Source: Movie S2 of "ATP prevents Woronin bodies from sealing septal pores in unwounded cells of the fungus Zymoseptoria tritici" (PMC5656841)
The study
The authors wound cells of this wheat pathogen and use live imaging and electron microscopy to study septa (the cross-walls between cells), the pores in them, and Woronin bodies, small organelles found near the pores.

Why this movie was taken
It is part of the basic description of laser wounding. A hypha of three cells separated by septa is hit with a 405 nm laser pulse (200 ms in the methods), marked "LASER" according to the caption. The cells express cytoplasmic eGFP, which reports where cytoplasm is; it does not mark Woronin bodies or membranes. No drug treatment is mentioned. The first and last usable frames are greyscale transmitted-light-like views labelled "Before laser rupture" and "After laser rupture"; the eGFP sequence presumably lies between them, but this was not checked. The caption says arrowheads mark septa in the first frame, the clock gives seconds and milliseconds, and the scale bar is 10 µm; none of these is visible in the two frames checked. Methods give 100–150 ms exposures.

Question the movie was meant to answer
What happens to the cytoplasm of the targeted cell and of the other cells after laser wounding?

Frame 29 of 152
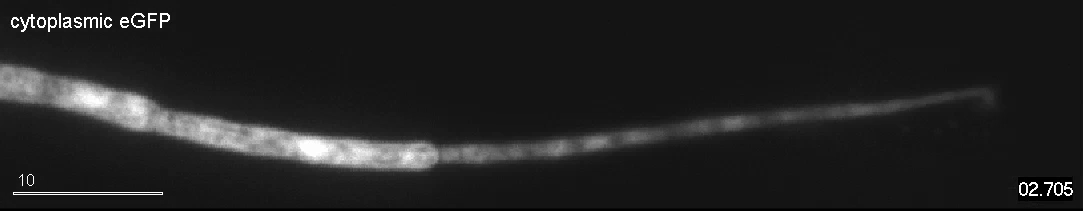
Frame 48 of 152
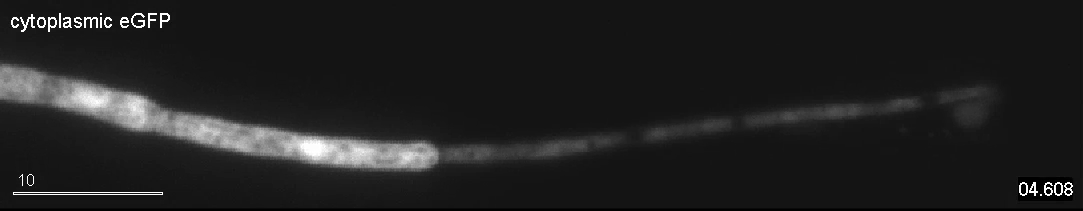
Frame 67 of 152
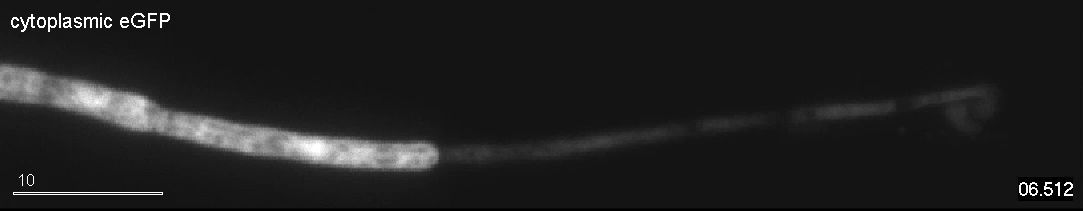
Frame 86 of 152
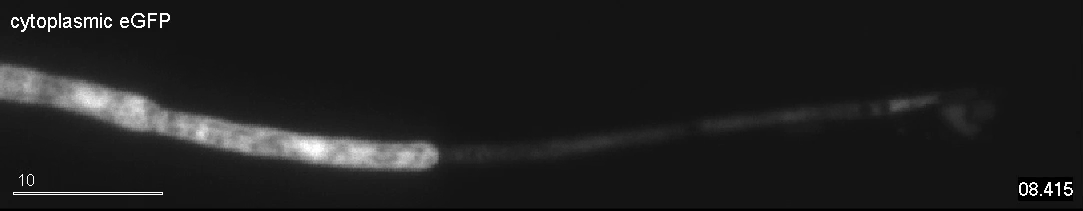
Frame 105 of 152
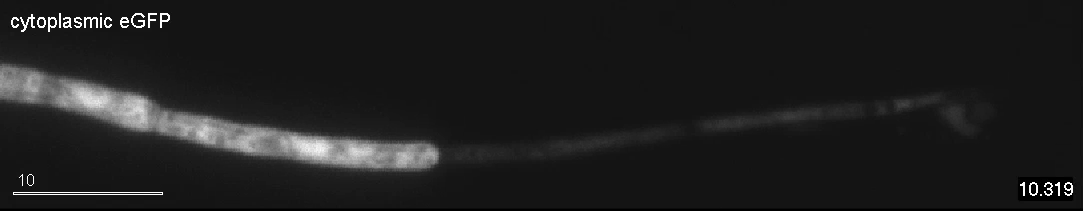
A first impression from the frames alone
The emptied cell is most depleted of eGFP next to the septum, which uniform water entry would not predict. Seen: from about frame 61 the stretch beside the septum is the dimmest part of the residue, although its patches barely move, and brighter residue remains farther out. Established reasoning: if water enters evenly along a tube closed at one end, speed rises toward the exit but dilution should be about equal everywhere. Inference: extra eGFP-free fluid may enter near the septum. One possibility is a plugged pore that passes water and small solutes but holds back protein; the middle cell could replace that water osmotically and keep its width. Swelling vacuoles, granules that exclude eGFP, or uneven trapping of eGFP could look the same. A point source at the septum should also carry material tipward, so fluid would have to slip past tethered organelles.

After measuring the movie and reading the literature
Wounded cell dilutes along its length, not from septum
In one burst tip cell of a fungal hypha, the green protein left inside thinned out by a similar factor at all depths measured, so the late dim stretch beside the cross-wall is not good evidence that the plugged pore is the main source of incoming fluid.

The decisive experiments, a small dye beside eGFP, changed osmolarity, and a strain without Woronin bodies, cannot be run on these files. What follows is one cell in one movie.

After rupture the tip cell recoils, then its remaining contents creep towards the wound for about six seconds. The reader saw the stretch beside the septum end up dim and suggested that protein-free fluid filters through the plugged pore.

The dimness is partly real but mistimed. Per length, the septum side is the brightest part through frame 60, still brighter than the 700-850 stretch at frame 86, and slightly dimmer only by frame 120. Corrected for tube width it is relatively dim from about frame 86. Its final retention, 0.24, is half that at 700-850 but equal to that at 600-700, and other places are dimmer.

The flow tests the mechanism. From frame 48, eGFP between the septum and each of two long-lived dark markers stays constant while the length about doubles or nearly so, so the later fall is dilution. Successive portions of that eGFP all stretch alike, 1.9-2.3 times by frame 75 in 7 of 7 quantiles. Fluid entering only at the septum would stretch the nearest portion 6 to 18 times, depending on diffusion. A model with no septum source and realistic diffusion gives 1.9-2.3.

Several measurements weaken this. Before frame 48 about a quarter of the eGFP behind marker A is lost, so markers may leak, and some spaces between markers do not conserve eGFP. Marker speeds favour distributed entry in only 5 of 8 windows, with a wide bootstrap range. The early dilution is larger than the simple model gives. A septum share of up to about 20% cannot be excluded.

The reader's expectation of equal loss holds for moving fluid, not fixed positions. The septum side began brightest, and stretching carried this brighter fluid tipward, so fixed points farther out seem to lose less. A remaining late deficit lies between the septum and a fixed gap at x≈690, part of it among granules; slip, excluded volume or trapping are possible and untested.

In Movie S4 the injured cell keeps more, not less, eGFP nearest the septum at 3 of 3 septa, though halo favours that.

The source paper's three figures and supplement show plugging and septum bending, not a dilution profile. Osmotic water entry into a burst cell would be unsurprising; it is inferred here, not shown.

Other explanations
1) Filtered flow through the plugged pore as main source: fails quantile stretch and brightness ratio with or without diffusion. For it: late relative dimness; 3 of 8 speed windows. About 3%.
2) Minor septum seep on top of distributed entry: once D is 5-15 µm²/s, profile error at frame 75 is 0.23-0.25 for 0-20% source, so up to about 20% is not excluded. The ratio (observed 1.48; 20% predicts 1.01-1.14, 10% 1.22-1.27, 0% 1.42-1.47) favours little or none. About 10%.
3) Granules excluding eGFP: a granule chain fills x≈455-570 in the last bright-field frame. But 600-690 is optically clear and equally dim, so at most a contributor, about 40%.
4) Barrier or trapping at x≈690: the late brightness step sits at a dark gap fixed from about frame 62, 17 µm from the septum. Contributor, about 60%.
5) Bleaching, focus, wall collapse: bleaching corrected, width and background stable after frame 29. Under 5% for the late pattern; could affect the unexplained loss before frame 48.

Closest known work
Nearest, opened: PMC5656841, the source. Same movie; bleeding, plugging and pressure difference described. Left as new: a mass budget and stretch profile showing late dilution distributed along one wounded cell.
PMC5745230 (opened, passages): review of Woronin body sealing; bulk flow and plugs resisting pressure; no dilution profile in those passages.
PMC10023807 (opened, passages): A. oryzae tips burst by hypotonic shock, scored for loss from flanking cells; no flow profile inside the burst cell in those passages.
Not opened (title and opening only): PMC5519613, A. niger compartments after dissection; PMC3869158, GFP loss from osmotically burst E. coli, same general idea without septa.
Searches in checks found no measured dilution profile in a wounded hypha.

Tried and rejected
My first argument, that A-B growth with conserved eGFP alone excludes a septum source, was withdrawn: most growth precedes frame 48, when eGFP upstream of A is being lost. Marker speeds were downgraded after per-window and bootstrap checks. Pre-wound baseline rejected for saturation. Automated bright-field width unusable. First diffusion model unstable, replaced by implicit. S4 too short and halo-affected to be a full control. Dye, osmolarity and Woronin-body mutant tests cannot be run here.

